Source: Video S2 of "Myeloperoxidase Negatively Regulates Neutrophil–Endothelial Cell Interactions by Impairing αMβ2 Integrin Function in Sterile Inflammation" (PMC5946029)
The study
The authors ask whether myeloperoxidase (MPO), a neutrophil granule enzyme that uses hydrogen peroxide to make oxidants, affects how neutrophils interact with endothelial cells and platelets in sterile inflammation. They compare wild-type and MPO-knockout mice.

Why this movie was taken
It is the MPO-knockout half of a pair; Video S1 is wild type. The cremaster muscle of an anaesthetised male mouse, inflamed by intrascrotal TNF-α, is filmed by intravital microscopy (60× water objective). Infused antibodies label neutrophils (Alexa Fluor 647 anti-Ly-6G) and platelets (DyLight 488 anti-CD42c). The colour key is not stated; red is presumably neutrophils and green platelets, with yellow where they overlap, on a grey transmitted-light image. Single panel. The printed clock runs from 2 min 20.8 s to 3 min 20.7 s, about 0.4 s per frame. The venules studied were 25–40 µm wide; no scale bar or flow arrow is visible in the frames supplied.

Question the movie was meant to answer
Without MPO, how do neutrophils and platelets behave in and around an inflamed venule?

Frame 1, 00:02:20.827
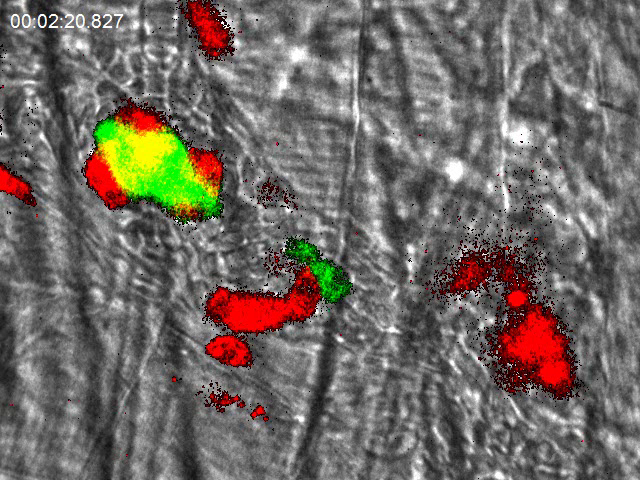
This is a small venule in TNF-α-inflamed cremaster muscle, running obliquely between striated fibres. From other work, TNF-α makes the endothelium display selectins and ICAM-1, so neutrophils roll, arrest through β2 integrins, crawl and migrate out. Platelets can then bind the arrested neutrophils, through P-selectin on PSGL-1 and GPIbα on Mac-1. Neutrophils normally release MPO, which turns hydrogen peroxide into hypochlorous acid. These cells, presumably from a knockout, lack it, so the test is whether recruitment and platelet binding still occur, and how strongly.

Recruitment is already well under way. Several Ly-6G-positive neutrophils lie along and beside the vessel, and one large platelet mass overlaps a cluster of them, with neutrophil bodies protruding around its edge. Nearby, a long, bent Ly-6G-positive body touches a much smaller platelet clump at one end; its bright part and dimmer arm suggest several touching neutrophils, though one elongated, crawling cell is possible. Other neutrophils carry no visible platelets, so association is uneven. CD42c marks platelets whether resting or activated, and overlap in one optical view shows proximity, not proven binding. Some neutrophils may already be in the tissue, but in a still frame the walls are too indistinct to decide. One frame cannot separate firm attachment from slow movement, and without the wild-type movie it says nothing about MPO's effect.

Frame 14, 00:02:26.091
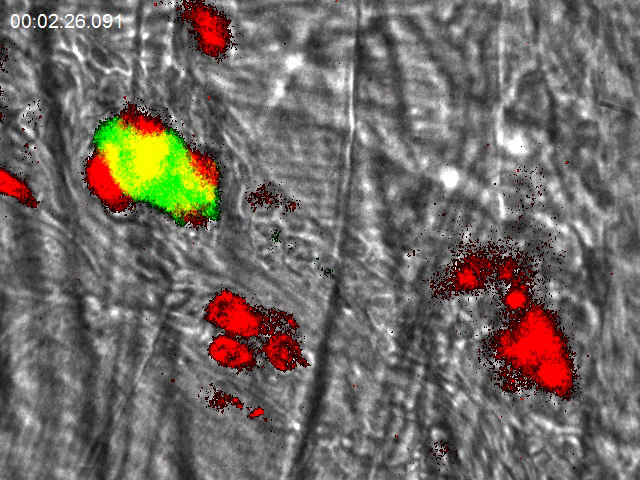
Part of the smaller neutrophil–platelet group comes apart while the large aggregate holds. Within about two seconds the platelet clump fades to a few CD42c specks, and the adjoining neutrophil arm separates, weakens in signal and is carried obliquely along the vessel, which shows the downstream direction. If a neutrophil is about 8 µm wide, this body first travels near 15 µm per second, then slows to about 5 µm per second, as a cell would if it rolled on transient selectin bonds; leukocytes in TNF-α-treated cremaster venules roll at about 3 µm per second in other work (PMC4411303). The remainder of the group resolves into several rounded neutrophils that stay nearly in place. Crawling is far too slow to explain this split.

Flow probably pulled the weakly held group apart: the cell-like mottling in the vessel gives way to streaks, as if flow sped up, although cells leaving the focal plane could also account for the fading. The large mass and its neutrophils barely move, indicating stable adhesion over these five seconds, so MPO-deficient neutrophils, if correctly assigned, can still hold on near platelets.

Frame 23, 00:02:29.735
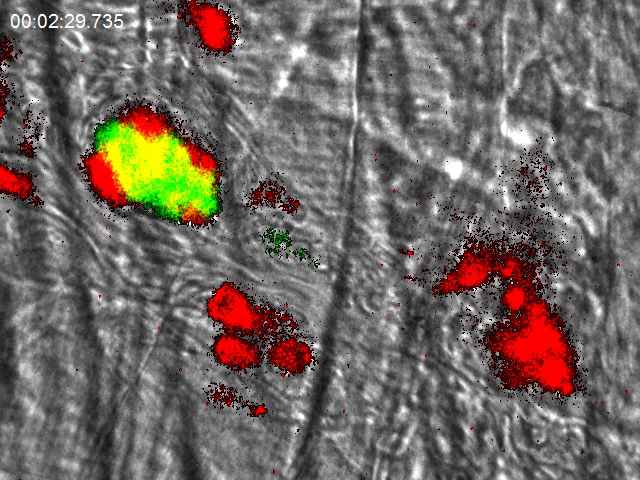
Blood keeps flowing past the adherent cells, and a small platelet deposit rebuilds beside the large aggregate. At the few CD42c specks left after the earlier break-up, signal strengthens over about three seconds into a short patch that holds its place while streaks of flow pass, so these platelets are probably held on the wall or on something stuck to it. The remnant could be capturing circulating platelets, perhaps through GPIbα and integrin αIIbβ3. However, Ly-6G signal also rises at several separate sites, so a slight focus shift may explain part of the gain, and also part of the earlier fading.

The faint Ly-6G-positive body that broke away keeps rolling downstream and passes out of the field of view within about 1.5 seconds, so its disappearance reports travel along the vessel rather than a sudden detachment. The rounded neutrophils left behind hold on, although the one farthest downstream begins to edge away. The large mass also holds, with streaks curving around it, suggesting that it narrows the lumen without blocking it.

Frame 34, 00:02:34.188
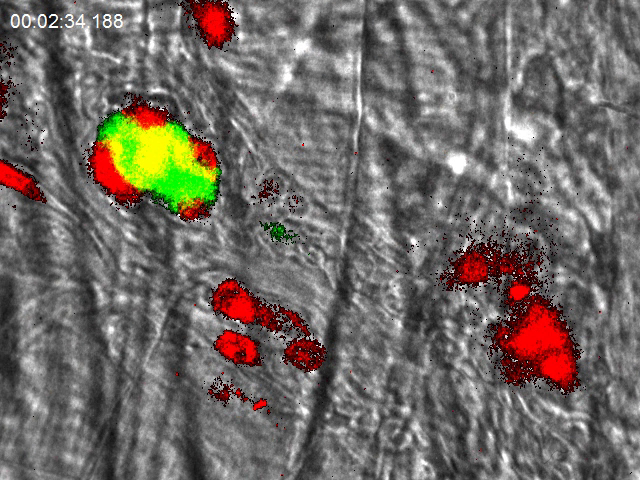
Adhesion persists under flow, and the small platelet deposit does not keep growing. Its CD42c patch shrinks to a compact spot that stays anchored, so what I called rebuilding was at most temporary. Some platelets may have washed off, but nearby dim Ly-6G signal thins too, so part of the loss may be focus.

In the group of rounded neutrophils, one cell edges away from its neighbours over about four seconds, widening the gap between them while the others hold position. Crawling would mean turning over Mac-1–ICAM-1 bonds, but drag on a loosely held cell could do the same. This cell now shows a rim with a dimmer centre, as expected for surface Ly-6G viewed near mid-cell. A thin Ly-6G strand links the group, either a stretched membrane process or the edge of another cell.

The large aggregate barely changes apart from small drift shared with the tissue, so its stable adhesion now spans more than 13 seconds, with no clear growth or embolisation.

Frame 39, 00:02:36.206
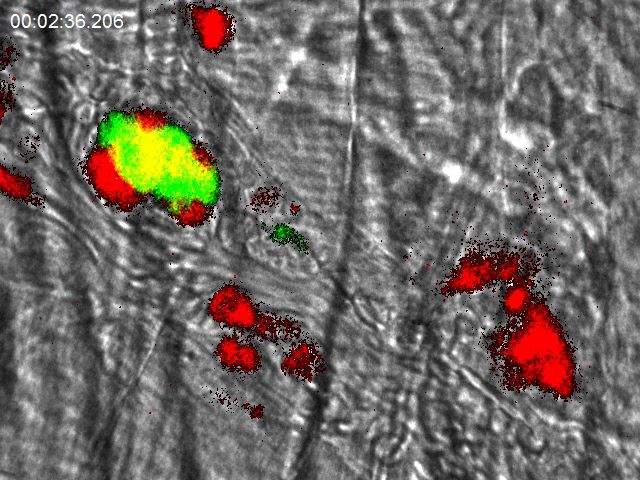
The adherent cells hold for another two seconds while blood keeps flowing past them. The texture beneath the large aggregate switches between smooth streaks and coarser mottling from one frame to the next, with no sustained change, so flow speed cannot be said to have altered. The muscle striations shift at the same time, and tissue movement or small focus changes are enough to vary how the passing blood cells look.

The neutrophils and platelets in the aggregate keep their arrangement. Their edges wax and wane as the tissue moves, with no net gain or loss. The small platelet deposit regains a little CD42c signal while Ly-6G also strengthens in the distant neutrophil cluster, so its earlier rise and fall was probably more focus than platelet capture and loss.

The neutrophil that had edged away makes no further progress, and its gap stays about the same. Its movement is therefore halting, which fits bonds that hold for a few seconds under drag better than steady crawling.

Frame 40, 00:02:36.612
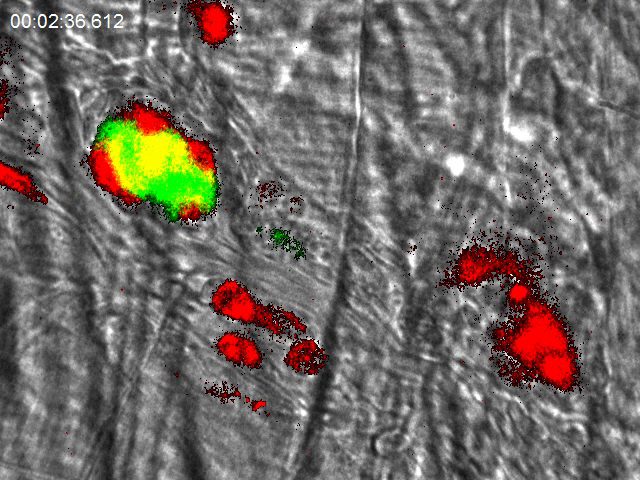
Neither the neutrophils nor the platelets visibly change their attachments over this 0.4 s; the tissue itself is moving, probably with breathing or muscle movement. Ly-6G-labelled neutrophils across the field shift one way with the muscle, while CD42c signal in both the large aggregate and the small deposit shifts the opposite way. Two separate platelet groups are unlikely to slide off their neutrophils together, so the markers were probably recorded at slightly different moments of the movement. The altered overlap in the aggregate, with more neutrophil exposed along one edge and less along the opposite one, is therefore not evidence of rearrangement.

Fine streaks show again beneath the aggregate, so blood is still moving past it. The rounded neutrophils keep their spacing, and clearer rims and a longer strand linking two of them fit sharper focus. Adhesion near platelets remains stable.

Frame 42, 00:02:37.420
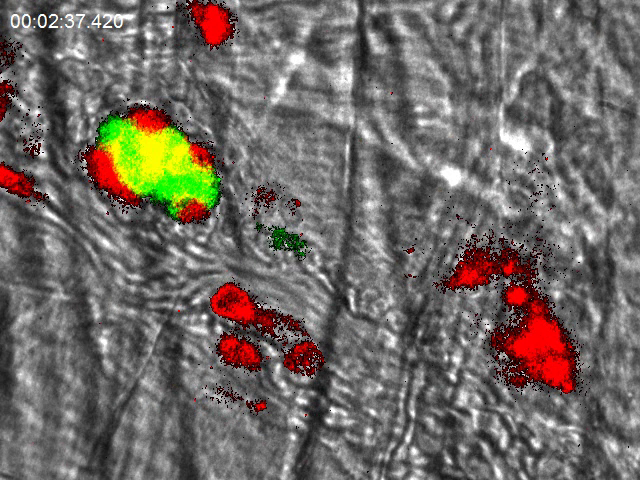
The adherent neutrophils and platelets stay attached over 0.8 s as blood divides around them. Flow streaks now bend beneath the large aggregate and arch over the nearest rounded neutrophil, as expected if both protrude into the stream and narrow its path. This supports the earlier idea of a narrowed but still open lumen. Coarser texture returns alongside the streaks, but the muscle detail changes too, so I would not infer a new drop in flow.

In the distant cluster, Ly-6G signal in the arched neutrophil region shifts toward one end, and a second small bright spot emerges. Neutrophils crawl at roughly 10 µm per minute in other studies, too slow for this change, so focus moving through overlapping cells is more likely than migration. The small platelet deposit looks slightly broader without clear growth. The offset between CD42c and Ly-6G persists as the tissue keeps shifting, so the altered overlap is still poor evidence that platelets have rearranged on the neutrophils.

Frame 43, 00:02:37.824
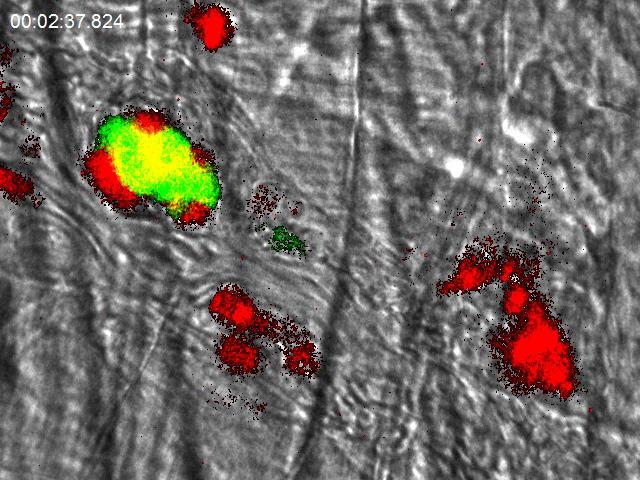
Neither neutrophils nor platelets visibly gain or lose attachments over this 0.4 s, and blood still streaks around the large aggregate and over the rounded neutrophils. The Ly-6G-positive cells at the vessel edge and in the distant cluster shift together by a similar small amount, which crawling cells would not do, so this is tissue movement. The muscle in the transmitted-light view shifts the opposite way and the two CD42c-positive platelet groups barely move, which again fits the three images being recorded at slightly different moments of the movement.

The rounded neutrophils lose their crisp rims and look patchier. The uppermost now shows two brighter parts and nearly meets the cell below. A neutrophil could not change shape or crawl this far so quickly, so focus passing through a different level of the cells, or of two overlapping cells, is more likely. The small platelet deposit neither grows nor sheds visibly. In the distant cluster the bright spots keep their arrangement, so nothing suggests migration there.

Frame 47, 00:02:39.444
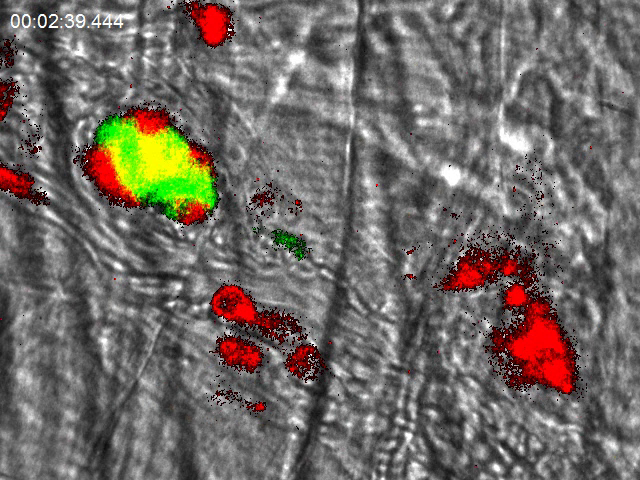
The neutrophils and platelets hold their attachments for another 1.6 s, while blood still streaks around the large aggregate. The rounded neutrophils regain sharp outlines within about 0.4 s, and the gap reopens between the uppermost cell and the one below. The uppermost again shows a Ly-6G rim around a dimmer centre. Such a quick return supports a passing focus change, not a shape change or contact between the cells.

A small Ly-6G spot beyond this group brightens at the same moment and then stays put, so it is probably part of an adherent cell lying at a slightly different depth, not a new arrival.

More neutrophil signal shows along the aggregate's edge nearest the small platelet deposit, but the marker offset remains a likelier cause than platelet loss. The deposit and the distant neutrophil cluster show no lasting change, so neither platelet accumulation nor migration is evident.

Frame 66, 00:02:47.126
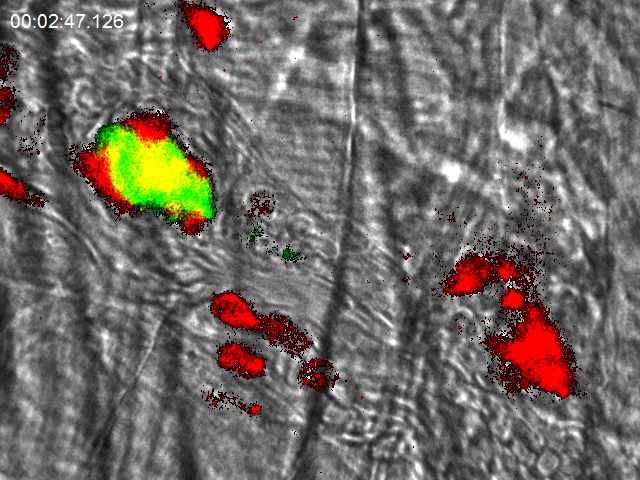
One neutrophil now gradually leaves its group, probably creeping along the vessel wall on bonds that break and re-form. After a pause of about five seconds, the lowest rounded cell moves roughly half its own width farther downstream over 7.7 s. Its nearest neighbour separates a little from it without moving far, and the other two stay put. A brief focus blur interrupts the view, but the separation remains afterward, so this is real displacement. If the cell is about 8 µm wide, it travels near 30 µm per minute. That is faster than crawling, about 10 µm per minute in other cremaster venules (PMC4007766), and slower than ordinary rolling, about 3 µm per second after TNF-α (PMC4411303). Flow dragging a loosely held cell fits well.

The small platelet deposit dwindles to faint CD42c specks, mostly in the last three seconds. Ly-6G stays strong in the distant cluster, so platelet loss is plausible, although a local depth change could mimic it. The large aggregate holds its place as blood streams around it, but a dim Ly-6G-positive extension begins to show on its upstream side. Adhesion strength clearly differs between neighbouring cells.

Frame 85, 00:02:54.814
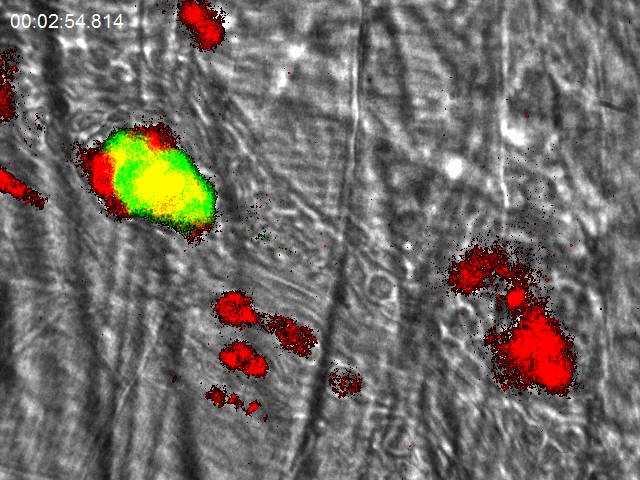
The large aggregate starts to give way: still for the first four seconds, it then slides a few micrometres downstream in the last four, platelets and neutrophils moving as one mass. Muscle landmarks and the distant neutrophil cluster stay where they were, so this is displacement through the vessel and not tissue drift. Flow drag on a mass that fills part of the lumen is probably exceeding the strength of its bonds to the endothelium. Its arrangement changes too: Ly-6G signal thins on the shoulder facing the lumen and strengthens inside the lower edge of the platelet mass, as if the aggregate were beginning to turn, though a neutrophil changing depth would look similar.

The departing neutrophil stays round and advances by about three-quarters of its width in 7.7 s, roughly 50 µm per minute if it is 8 µm wide. That is faster than crawling but well below usual rolling speeds, so weak bonds are probably yielding to drag. The nearest neighbour also moves downstream, by about a quarter of its width, leaving a thin Ly-6G bridge to the upper cell.

The small platelet patch fades almost completely. A dim Ly-6G-positive cell by the wall just ahead of the aggregate fades at about the same time, so a local depth change probably contributes.

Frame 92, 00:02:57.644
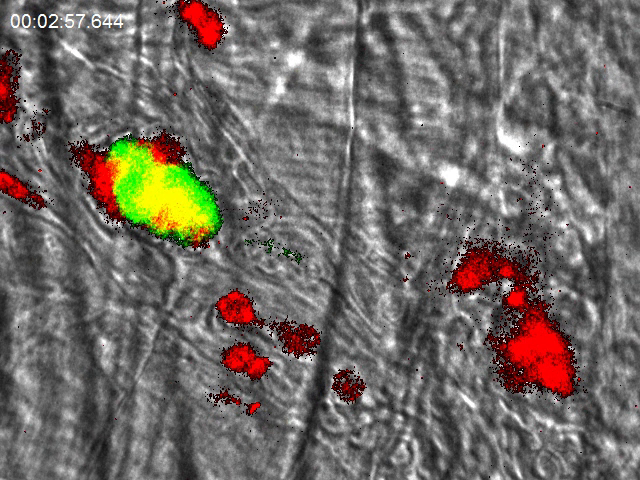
The large aggregate now slides steadily downstream, by about a quarter of a neutrophil width in 2.8 s, near 45–50 µm per minute if a neutrophil is 8 µm wide. Both its CD42c and its Ly-6G signal advance while the distant neutrophil cluster stays in place, so platelets and neutrophils are carried together and marker offset cannot explain it. The bonds within the mass therefore outlast those holding it to the wall. More Ly-6G signal shows within the lower part of the platelet mass and less on its lumen-facing shoulder, consistent with the mass turning as it slips.

The departing neutrophil does the reverse and slows almost to a stop, moving less than a tenth of its width, probably because new or stronger bonds to the endothelium now resist flow. Slow rolling is often discontinuous, so this may be a pause rather than firm arrest.

The small platelet patch briefly regains a compact CD42c spot, then thins to a short row of specks lying farther downstream than before. Some platelets therefore remain, and they too seem to be moving along the vessel.

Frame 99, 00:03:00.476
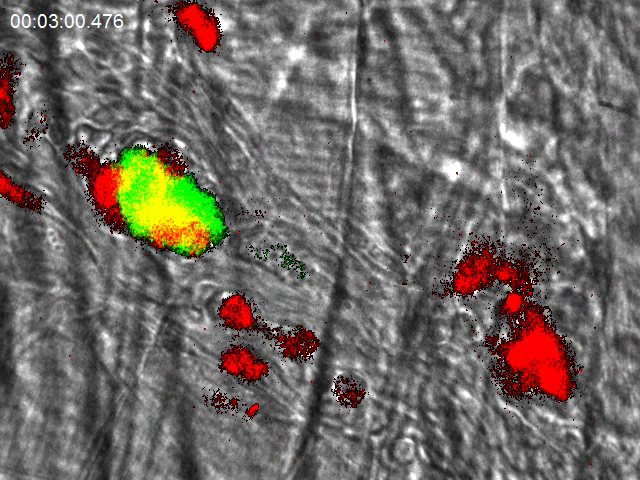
The aggregate keeps sliding downstream at about 40 µm per minute, having now moved by roughly a quarter of its own length since it was last still. Its neutrophil signal advances with its platelets, and the distant cluster does not, so the wall bonds under it are still failing or being replaced one after another, much as in slow rolling. The neutrophil signal inside its lower edge has become a lasting feature, while the luminal shoulder has lost most of its own. That points to a real rearrangement, either rotation of the mass or neutrophils and platelets shifting depth within it. On the upstream side a dim Ly-6G-positive body begins to trail behind.

The slowly rolling neutrophil advances only about a tenth of its width, close to crawling pace, so its bonds are nearly holding against flow. Its nearest neighbour keeps the thin Ly-6G link to the upper cell.

The small platelet patch gains a little CD42c signal and moves downstream along with the aggregate. Curved streaks around the aggregate's upper end suggest that blood is still deflected past it.

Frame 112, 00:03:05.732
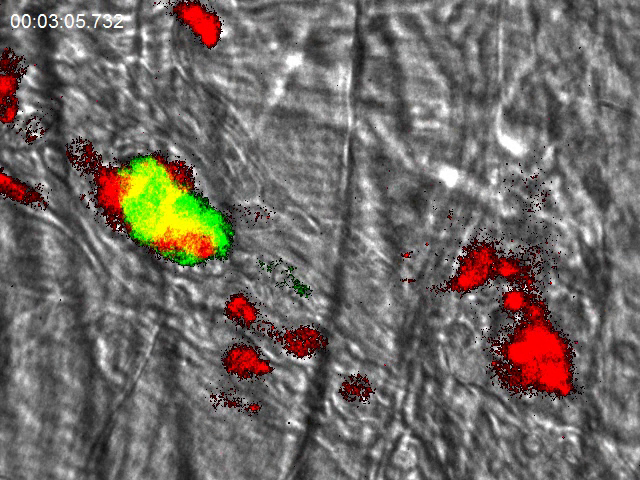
The aggregate continues downstream but slows, covering about a quarter of a neutrophil width in 5.3 s, near 25 µm per minute. Its CD42c outline changes from a smooth oval to one with a shallow waist on the lumen-facing side, so drag may be stretching it, though the waist varies between frames. On its upstream side the dim Ly-6G-positive body is now a separate rounded shape joined to the mass by a thin strand, as if a neutrophil tail or membrane tether were being drawn out; a separate cell uncovered by the departing mass would look the same.

The formerly rolling neutrophil keeps inching along at about 10 µm per minute, within the range of crawling, so it has not firmly stopped. The lower rounded cell stays in place, and the thin link between the other two persists. The upper rounded cell, which the aggregate is approaching, loses about a quarter of its Ly-6G area while the cell below it changes little. It may be moving out of focus or thinning against or through the wall; the view cannot tell.

The platelet patch moves on with the aggregate, keeping a similar distance ahead of it, and does not clear.

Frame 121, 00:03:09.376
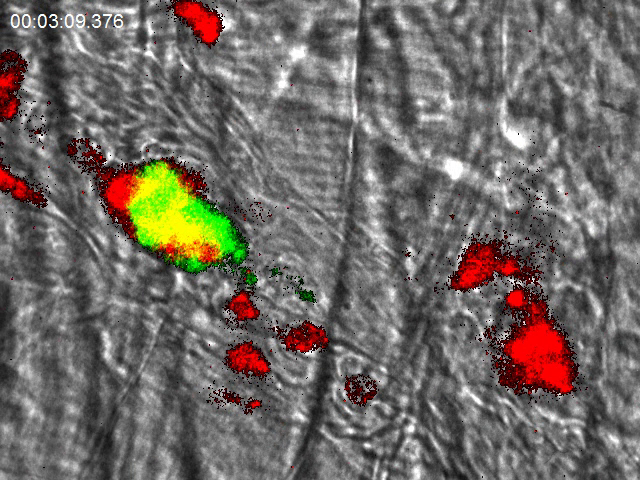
The sliding aggregate now appears to be yielding platelets at its downstream end, the first possible shedding from it. It moves on by another quarter of a neutrophil width in 3.6 s. A small CD42c bulge points from its lower edge about 0.8 s before the end of this interval. By the end, a short tail extends from the downstream tip toward the upper rounded neutrophil, ending in a separate speck. Flow drag probably stretches weak platelet–platelet bonds here, perhaps as membrane tethers, while the core stays together; contact with the rounded neutrophil now lying close ahead could also pull platelets off. The bulge and tail lie at different points, so they may not be the same platelets. A passing platelet clump or a depth change could also explain the tail, and nothing has yet clearly left.

The formerly rolling neutrophil scarcely advances. The platelet patch ahead of the aggregate stays separate from the new tail and lies on the edge of a rounded, unlabelled body. The upper rounded neutrophil continues to lose Ly-6G signal in place.

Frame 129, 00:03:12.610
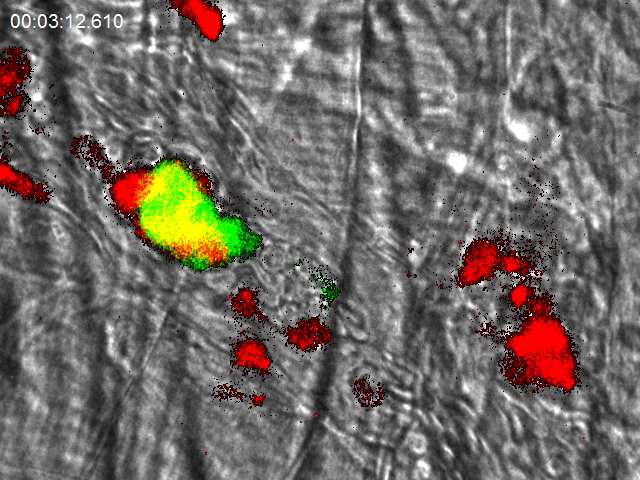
A small group of platelets has probably broken from the aggregate's downstream tip. Within about 0.4 s the CD42c tail no longer reaches the tip, and a loose patch appears just downstream, merging with the specks already there. CD42c signal in this patch rises several-fold, lingers for about 1.5–2 s, then its trailing part closes up on the leading part, and the compacted group moves downstream and thins. The platelets travel about two neutrophil widths in 3.2 s, near 5 µm per second on average. Free platelets would be swept away far faster, so these probably roll on transient bonds to the wall or to another cell, perhaps through GPIbα. A rounded, mottled, unlabelled body beside the patch could be that cell, since the signal follows its margin. A slow passing clump or depth change remains possible.

The aggregate's core stays coherent as it inches forward, but its tip becomes a platelet-rich lobe behind a recurring waist, perhaps stretched by flow. The slowly rolling neutrophil moves on again, by about a fifth of its width. The other rounded neutrophils keep their places, so the local release did not dislodge them.

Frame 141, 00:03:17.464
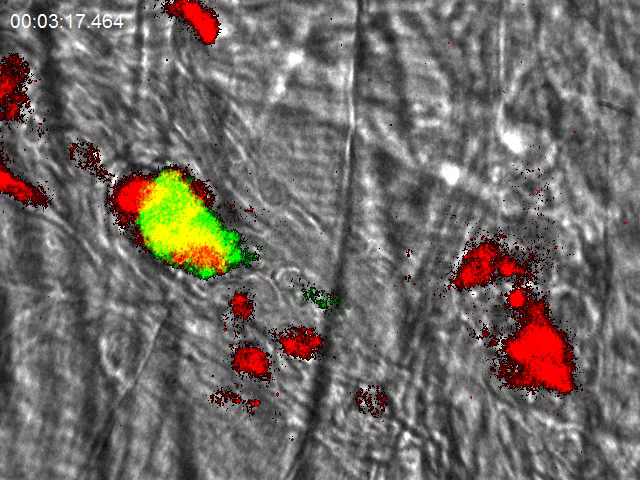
The loosened platelets are held rather than swept away, while the platelet-rich tip of the large aggregate shrinks back. The detached CD42c patch spreads into a short row again within about 0.8 s, then keeps nearly the same place beside the rounded neutrophils for the rest of these five seconds. The patch borders a rounded, unlabelled body, so it may be held there or on the wall; it also resembles the earlier specks, so not all of it need have come from the aggregate.

The tip lobe mostly persists until about the last second, when it shortens and dims, leaving sparse CD42c just beyond it. Further platelet loss, elastic recoil or a depth change could each explain this; no fragment visibly departs. The neutrophil-bearing core creeps forward more slowly than before, by less than a fifth of a neutrophil width, and the dim Ly-6G-positive body stays behind it.

The slowly rolling neutrophil advances by about a quarter of its width, near 25 µm per minute, so it has not arrested. The lower two rounded cells stay put, while the upper one, now close to the aggregate's tip, keeps losing Ly-6G signal.

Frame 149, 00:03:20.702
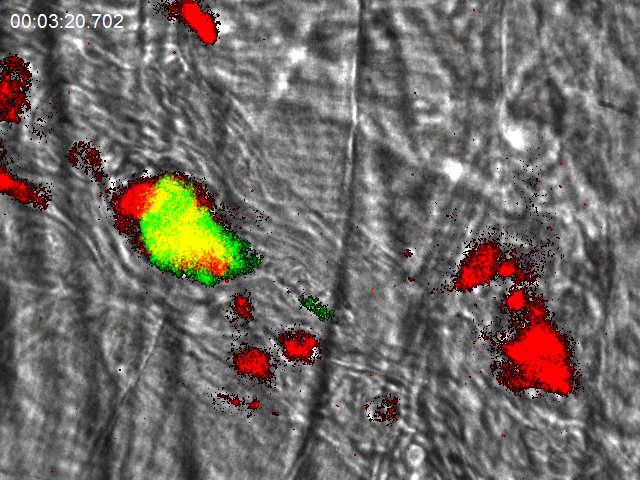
The mixed neutrophil–platelet aggregate ends the minute intact and now moving only slowly, and its downstream tip does not keep losing platelets. Where only sparse CD42c lay beyond the shortened tip, signal now forms a dim, continuous lobe again, so the earlier shrinkage was probably reversible stretching or a depth change. The detached platelet patch flickers but holds its place, ending as a compact streak. This fits platelets tethered to the wall or to a cell. On the upstream side the dim Ly-6G-positive body remains behind, joined to the mass by a thin strand.

Blood still parts around the aggregate's upper end, where curved streaks appear briefly. The neutrophil that left its group speeds up again, covering about a third of its width in 3.2 s, near 55 µm per minute, so its halting movement never became firm arrest. The lower two of its former neighbours stay in place, and the upper one is reduced to a small Ly-6G remnant.

Assuming the knockout label is right, neutrophils without MPO can stay attached and hold platelets for at least a minute, but the grip on the wall differs between cells and was not firm for the aggregate. Whether they do so less often or less firmly than wild-type cells needs counts across venules.

